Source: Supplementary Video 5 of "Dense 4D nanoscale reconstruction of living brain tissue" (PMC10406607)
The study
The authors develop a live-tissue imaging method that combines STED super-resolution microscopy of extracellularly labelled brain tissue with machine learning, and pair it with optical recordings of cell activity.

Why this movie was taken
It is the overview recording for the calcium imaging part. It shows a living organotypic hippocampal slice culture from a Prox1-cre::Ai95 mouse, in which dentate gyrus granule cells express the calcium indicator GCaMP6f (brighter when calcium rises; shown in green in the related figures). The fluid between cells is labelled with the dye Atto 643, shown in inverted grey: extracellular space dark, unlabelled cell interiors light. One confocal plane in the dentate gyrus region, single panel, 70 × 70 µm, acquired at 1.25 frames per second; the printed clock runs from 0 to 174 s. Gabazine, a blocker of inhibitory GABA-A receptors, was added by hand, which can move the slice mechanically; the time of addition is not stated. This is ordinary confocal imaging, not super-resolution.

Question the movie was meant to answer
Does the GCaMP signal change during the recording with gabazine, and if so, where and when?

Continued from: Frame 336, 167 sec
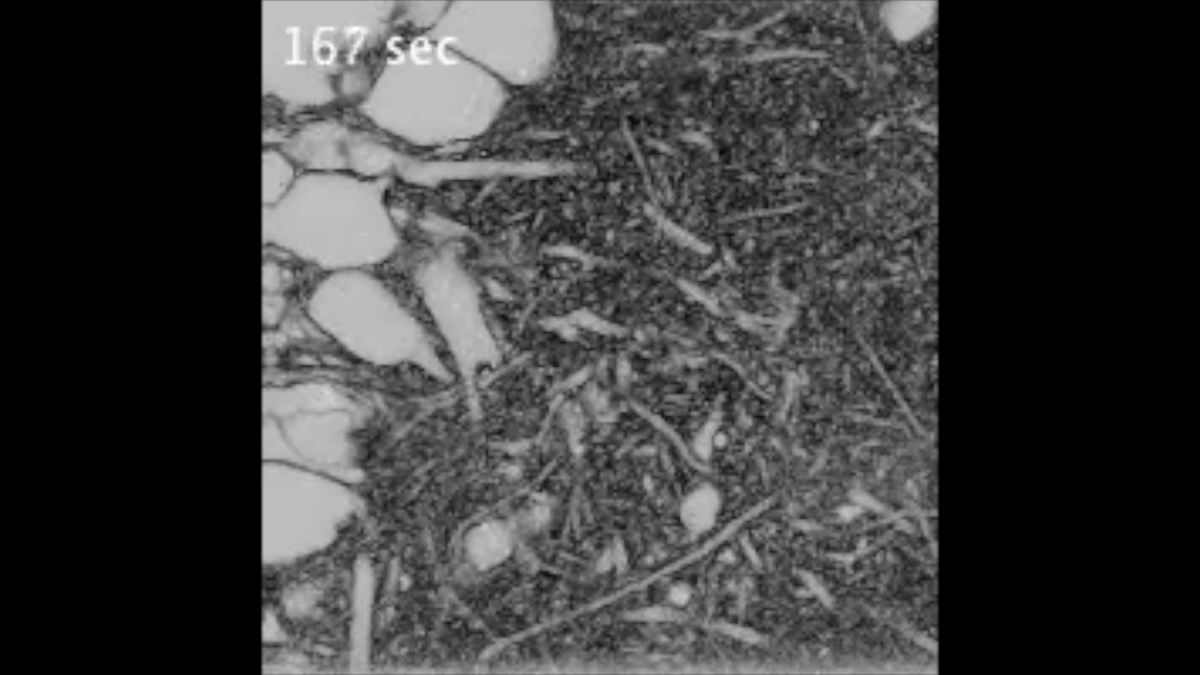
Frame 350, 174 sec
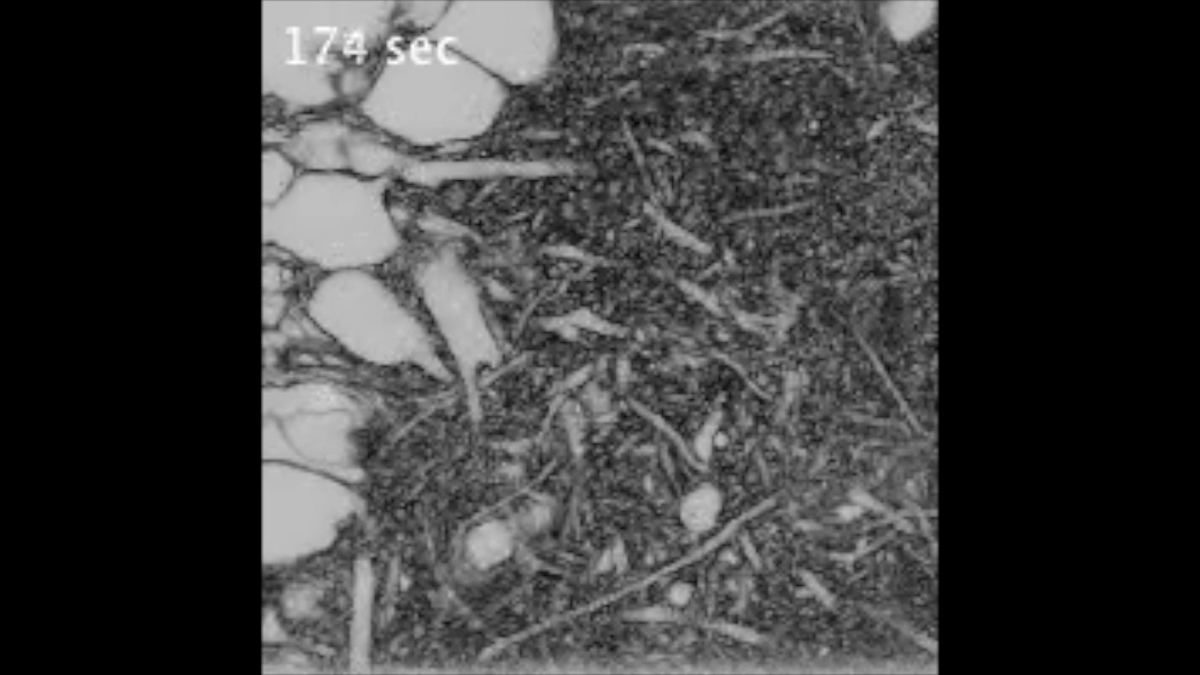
The granule cells stay quiet to the end of the recording: GCaMP6f rises in no soma or neurite through 174 s, although the structures lit by earlier bursts remain in the plane. This pause of about 31 s is now longer than any interval between bursts (15 to 28 s). It may be another variable recovery or waning excitability; without a sixth burst or more time, the two cannot be separated. A few thin neurites can be followed slightly further, more likely from slow depth drift than growth. Somata remain unswollen and exclude Atto 643.

Overall, silence until 53 s gave way to five shared bursts across the cell layer and neuropil, which fits gabazine releasing recurrent excitation from GABA-A restraint. The 14 s pre-drug baseline is shorter than every interval between bursts, so it alone cannot exclude slow spontaneous bursting. The full 53 s of silence makes a change after gabazine more convincing, but washout or a vehicle control would be needed to prove the cause.

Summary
Dentate granule cells normally fire sparsely because GABA-A inhibition restrains them. Gabazine blocks those receptors, so excitation can recruit many cells together. The resulting spikes admit calcium, which brightens GCaMP6f until pumps and exchangers remove it.

Here, the cells showed no burst during the 14 s before the gabazine label or for 39 s after it. A small speckle present in one soma at 0 s was probably not spike-related. The slice was jolted at 16 s, crept by about half a micrometre more, jumped again at 34 s and was steady by 40 s. Neurites lit faintly at 53 s, and one elongated soma joined at 54 s. Larger shared bursts followed at 75, 103, 128 and 143 s, filling soma cytoplasm, thick processes and neurites. Each returned close to baseline brightness within about three seconds; the faint tint that lingered longer was held by video compression. The cells then stayed quiet until 174 s. Somata kept excluding Atto 643 without obvious swelling, so bursting caused no visible membrane damage.

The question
Yes. GCaMP6f changes in five transient, shared bursts, beginning at about 53, 75, 103, 128 and 143 s. They involve somata along the layer's edge, their thick processes and scattered neurites; several neighbouring somata and rounded profiles stay dark. The movie answers whether, where and when clearly, within one plane and one scan. The clock advances one second per new image although the stated scan interval is 0.8 s, so true intervals could be up to a fifth shorter. The 0 and 39 s frames show silence, 54, 75, 104, 129 and 143 s show activity, and 174 s shows return to baseline. Gabazine as the cause is supported only partly: the baseline is short, the slice was jolted during addition, and there is no vehicle control or washout. The paper's bouton-level recording after gabazine also shows brief, separate transients, 24 and 34 s apart, but it is not a control.

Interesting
First, a profile one to two micrometres across brightened ahead of two bursts: early in the 103 s scan, before the third burst's mid-scan onset, and at 127 s, about one scan before the fourth. It showed no lead before the second or fifth. It could be a mossy fibre bouton or dendritic site receiving early excitation. Confidence that it led is moderate; that it triggered anything, low. Faster imaging across repeated bursts, with local stimulation, would test this.

Second, bursts were separated by about 21, 28, 25 and 15 s, then by at least 31 s of quiet. In cortical cultures without GABA-A inhibition, irregular pauses of tens of seconds fit synaptic depression, cellular adaptation and chance (PMC3795681). Irregularity is clear here, but its mechanism is speculative. Longer recordings with patch-clamp and potassium-channel blockers would help.

Third, thin neurites lost most of their signal within about one scan, while somata at similar scan levels often kept a fifth to two fifths, for example at 76 and 144 s. Thin compartments may clear calcium faster. The thick process behaved much like some somata, and one layer-edge soma was slowest, so spike number or indicator level also matters. Confidence is moderate. Fast line scans of uncompressed data, with pumps inhibited, would test it.

